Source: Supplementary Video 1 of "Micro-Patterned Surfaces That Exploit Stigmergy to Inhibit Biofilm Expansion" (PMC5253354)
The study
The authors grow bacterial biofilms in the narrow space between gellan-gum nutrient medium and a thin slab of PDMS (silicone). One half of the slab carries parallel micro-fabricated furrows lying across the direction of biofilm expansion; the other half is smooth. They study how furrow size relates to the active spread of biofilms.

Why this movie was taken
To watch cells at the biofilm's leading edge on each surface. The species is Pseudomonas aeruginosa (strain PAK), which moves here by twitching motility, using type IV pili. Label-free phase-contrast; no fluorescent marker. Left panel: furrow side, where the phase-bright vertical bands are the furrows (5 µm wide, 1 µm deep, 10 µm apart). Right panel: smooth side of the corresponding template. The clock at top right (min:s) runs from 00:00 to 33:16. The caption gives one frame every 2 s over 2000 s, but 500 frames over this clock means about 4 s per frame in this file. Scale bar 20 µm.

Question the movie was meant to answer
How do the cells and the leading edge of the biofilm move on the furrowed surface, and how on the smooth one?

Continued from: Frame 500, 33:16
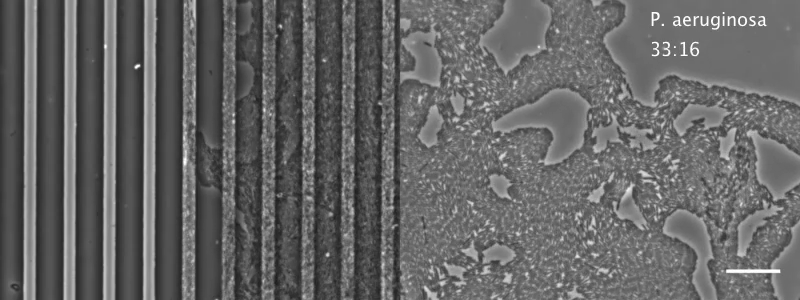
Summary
P. aeruginosa spreads as cohesive groups of twitching rods, presumably pulled by pili and held together by cell-cell contact. On the smooth side, compact rafts led at 00:00. Two merged within a minute, and new groups then budded, turned and fused into a network (joins at 15:28–15:44, 17:08–17:24, about 27:00 and 29:24). One lobe left the field by 14:20 and other groups followed. Supply links repeatedly thinned, broke and re-formed (22:40–27:04). The leading raft hooked, stalled and piled up its cells from about 17:24 to 21:04, then released them through side buds. By 33:16 a broad sheet with shifting tears covered much of the field.

On the furrowed side, cells crossed one ridge by 04:12, turned about 90° and filled one arm of the new furrow by about 06:30. The other arm held only scattered rods for some 17 minutes. A compact group then ran along it (23:16–26:40), leaving gaps, and a second, denser one packed it by 32:20. The next ridge stayed bare.

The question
On furrows, cells advance along the channels and rarely cross between them. They filled about 50 µm of furrow in two minutes, yet the front gained only one furrow in 33 minutes, through one narrow bridge (04:12, 06:28, 33:16). The furrow sets the axis, while the direction along it can switch. On the smooth surface, rafts advance in changing directions, branching, curving and fusing; the leading raft's tip ended about 110 µm from its start by 17:24, then gained less than 10 µm by 22:56.

The movie answers clearly for these fields: furrows redirect motion and hold back forward spread. It answers only partly in general, because it shows one field per surface, one furrow size and unequal starting fronts. Pili and forces are not visible.

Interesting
First, on the smooth side isolated rods and small clusters mostly barely moved until neighbours reached them (15:00–20:04, 24:40–29:08), yet in the sparse furrow arm single rods hugging a wall glided about 8–15 µm, some within half a minute, and sometimes reversed (15:00–17:44). One rod in mid-furrow sat still. A contact surface, whether neighbour or wall, may sustain twitching. I am fairly confident of the pattern, not the cause; some cells could be dead or stuck. On submerged glass, single cells of this species do twitch extensively (PMC4306409). Track single cells with a viability dye, in furrows and on flat silicone, with and without DNase.

Second, raft-tip speed was poorly coupled to supply: the tip advanced with a nearly severed rear (11:36, 14:36) yet stalled when well fed (19:32). Traction within the raft and cell alignment may set speed. Confidence is moderate. Cut feeders with a laser, measure traction, and use confocal imaging to test whether mottling marks stacked cells.

Third, the foremost furrow started no new crossing even when one arm was packed (06:30–12:52) or both were (33:16), which weakens low supply as the explanation. Crossing may require cells to reorient into a raft, or to overcome tighter confinement over ridges. Confidence is low, given one bridge. Vary furrow depth and gel stiffness and count crossings over longer times.

